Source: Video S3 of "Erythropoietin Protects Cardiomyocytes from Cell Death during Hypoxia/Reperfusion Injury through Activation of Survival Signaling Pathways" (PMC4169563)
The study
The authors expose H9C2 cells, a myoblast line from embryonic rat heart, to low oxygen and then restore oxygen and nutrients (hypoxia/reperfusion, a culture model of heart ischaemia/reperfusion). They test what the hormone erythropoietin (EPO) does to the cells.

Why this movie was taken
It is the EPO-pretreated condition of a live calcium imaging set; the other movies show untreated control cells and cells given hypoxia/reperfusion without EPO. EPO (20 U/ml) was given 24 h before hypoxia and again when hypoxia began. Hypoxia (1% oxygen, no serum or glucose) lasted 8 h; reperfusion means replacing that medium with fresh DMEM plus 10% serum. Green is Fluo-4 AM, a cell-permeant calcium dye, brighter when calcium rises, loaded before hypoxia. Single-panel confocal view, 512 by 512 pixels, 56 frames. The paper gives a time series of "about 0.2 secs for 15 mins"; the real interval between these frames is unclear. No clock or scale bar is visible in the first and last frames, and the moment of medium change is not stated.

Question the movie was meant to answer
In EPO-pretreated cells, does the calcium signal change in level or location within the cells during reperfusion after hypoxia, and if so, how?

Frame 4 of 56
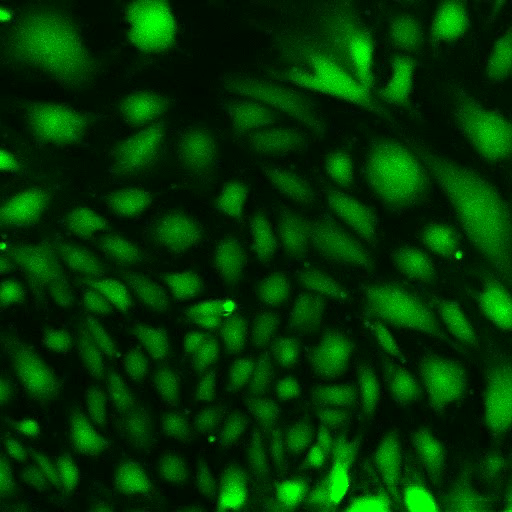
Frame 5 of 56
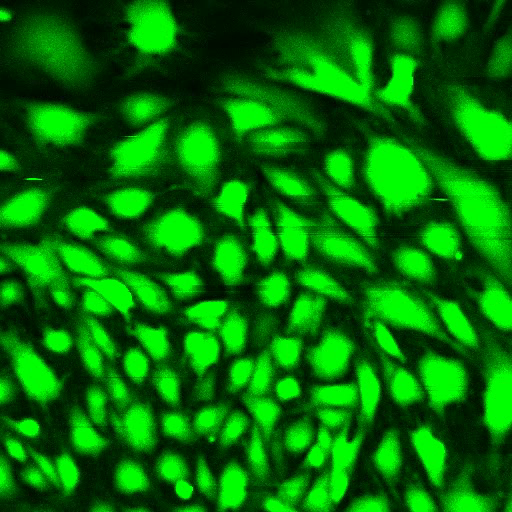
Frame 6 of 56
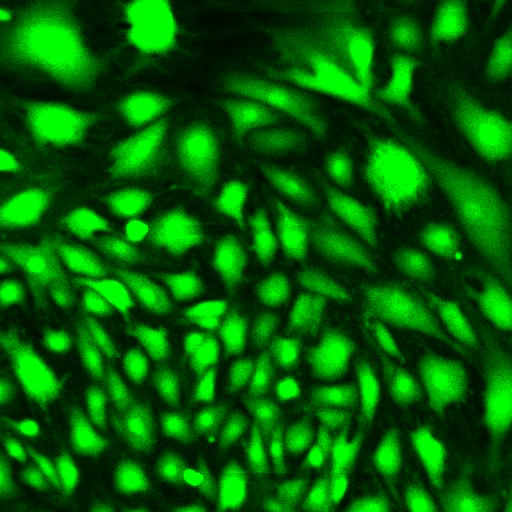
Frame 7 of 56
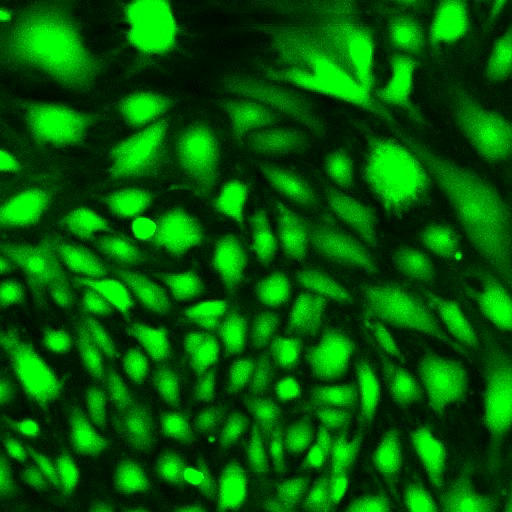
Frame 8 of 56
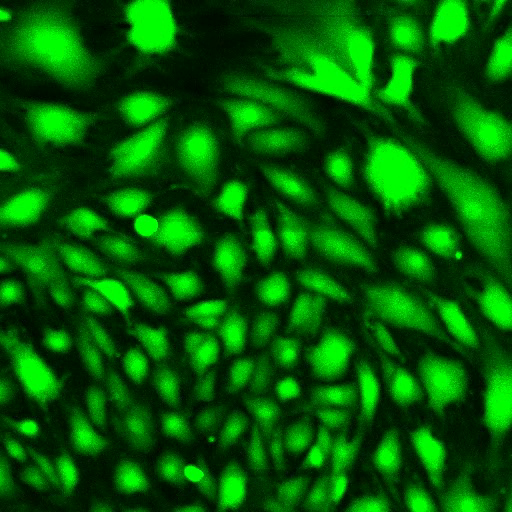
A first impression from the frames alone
A displaced particle may time the stimulus: flow arrives mid-scan and calcium rises within a fraction of a frame. Seen: the particle is compact in frames 1-2, broken and irregular in frame 4, and gone in frame 5. Cells around it are still dim in frame 4, while cells nearer the early edge are already bright, one of them only in its half nearest that edge. In frame 5 nearly all cells are bright except much of the sparse margin, which follows by frame 6. Inference: if the scan runs from the sparse margin toward the early edge, medium reached the particle partway through frame 4 and lines scanned later caught the rise. Much of the apparent calcium wave would then be raster timing, and the response would start soon after flow. That favours a fast trigger such as shear-released ATP, mechanosensitive channels or serum agonist over slow relay or gradual pump failure. Some cells along the early edge do not respond in frame 4, so real differences in delay remain.

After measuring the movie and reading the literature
Scanning shapes an apparent calcium wave
In one movie, cells across the field brighten within about one frame of debris starting to move, and top-to-bottom scanning creates part of the apparent calcium wave, although a fast real bottom-to-top delay probably remains.

These EPO-treated, oxygen-starved heart myoblasts brighten abruptly in the calcium channel: 5 of 101 cells by frame 4, 97 by frame 5 and all 101 by frame 6. The first reader proposed that a displaced particle times the fluid's arrival and that the scanner makes much of the apparent wave. That is partly right.

What counts against it comes first. If the wave were only raster timing, onsets corrected for line time should show no position effect. A fit instead prefers a real bottom-to-top delay of 0.15-0.17 frame, or up to 0.67 frame if half the interval is dead time; at a stricter threshold it is undecided. Dead time and frame interval are unknown. Eleven of 16 bottom cells are not yet raised in frame 4, and four sparse top cells rise only in frame 6. The untreated hypoxia/reperfusion movie has no surge at all.

What holds is this. The particle is whole through frame 3; in frame 4 its last lines slide left, and by frame 5 it is gone. Brightness steps in the untreated movie show the top unchanged and the bottom changed in one frame, then everything changed in the next, so scanning runs downward if settings were shared. With line times, 0 of 75 samples respond before 4.8, 5 of 26 from 4.8 to 5.0, 6 of 10 from 5.0 to 5.2 and 91 of 91 afterwards. The sharp division between flat upper rows and bright lower rows in frame 4 is therefore largely where the scan line was. A relay lasting several frames is a poor fit. The first cell rise follows the particle's displacement by about 0.27 frame, possibly 0.4 if debris at the left edge marks earlier flow. This rests on one particle. The supposed half-responding cell is two touching cells.

The cause is untested. The medium returned 10% serum, and serum return evokes a sudden rise with oscillations or a peak-plateau in starved mesothelial cells. Flow-released ATP triggers calcium signals in endothelium and atrial myocytes. Nothing here separates them, and bleaching, saturation and a brighter background limit amplitude claims.

The paper shows only endpoint brightness in Figure 6 and reads it as preserved calcium homeostasis. The timing is not described in the passages found. The result is mainly a caution: this rise begins acutely around fluid movement, and its spread cannot be read as cell-to-cell propagation from these frames. The biology is a probable new instance of a familiar response.

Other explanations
1. A fast upward fluid or signal front is the main cause, raster secondary: not excluded. Fits give 0.15-0.67 frame to cross the field depending on dead time, which I could not measure. It overlaps the best reading; ~10% that raster contributes little. Evidence against a slow multi-frame relay: 97 of 101 cells have responded by frame 5, whereas a simulated 2-frame front leaves roughly half unresponsive then.
2. Local density rather than position sets the late top margin: weak support, not separable (rho 0.45, p 0.09 in top 150 rows, n=15; 0.30, p 0.013 mid-field).
3. Bottom-to-top scan: contradicted by S2 and the particle cut; <5%, assuming shared settings.
4. Gain, laser or focus change: rejected as main cause, because frame-4 neighbours on nearby rows range from 1.0 to 2.7x and there is no image shift. A contribution is possible: darkest pixels roughly double from 14 to 28 and then fall. ~5%.
5. Gradual pump failure or reoxygenation: poor fit to a one-frame peak then decay; ~5%.
6. Serum versus shear/ATP: cannot be separated here.

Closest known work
Nearest: PMC4653679 (opened, passages). 1% FCS given to mesothelial cells after 24 h without serum produces a sudden cytosolic calcium rise lasting ~40 s, then oscillations (about 70%) or a single transient/peak-plateau. Same: serum return, sudden peak, plateau in some cells. Differs: cell type, no hypoxia or EPO, no flow marker. Left as new: only the setting (EPO-treated H9c2 after hypoxia) and the internal timing mark from one particle.
PMC6297820 (opened, passages): flow on endothelium triggers ATP release and calcium signalling. Differs: controlled shear, endothelium.
PMC7794727 (opened, passages; review): shear causes immediate ATP release and global calcium waves in rat atrial myocytes. Differs: mature myocytes.
PMC6190056 (opened, passages): shear and ATP combined in a microfluidic device, endothelium.
PMC5700273 and PMC4227220 (search openings only, not opened): H9c2 hypoxia/reoxygenation calcium overload.

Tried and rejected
Exactly simultaneous onset: disfavoured (LR 6.9-8.5 at thresholds 1.15 and 1.25; undecided at 1.5). My earlier inference that dead time is small: withdrawn, because the smooth curve across frames 4-5 presupposes no real front. Bottom-to-top scan. Stage shift. Whole-line gain step. Half-responding cell. Surge in S1/S2: none. Search for raster-corrected calcium onset: nothing relevant in one query.

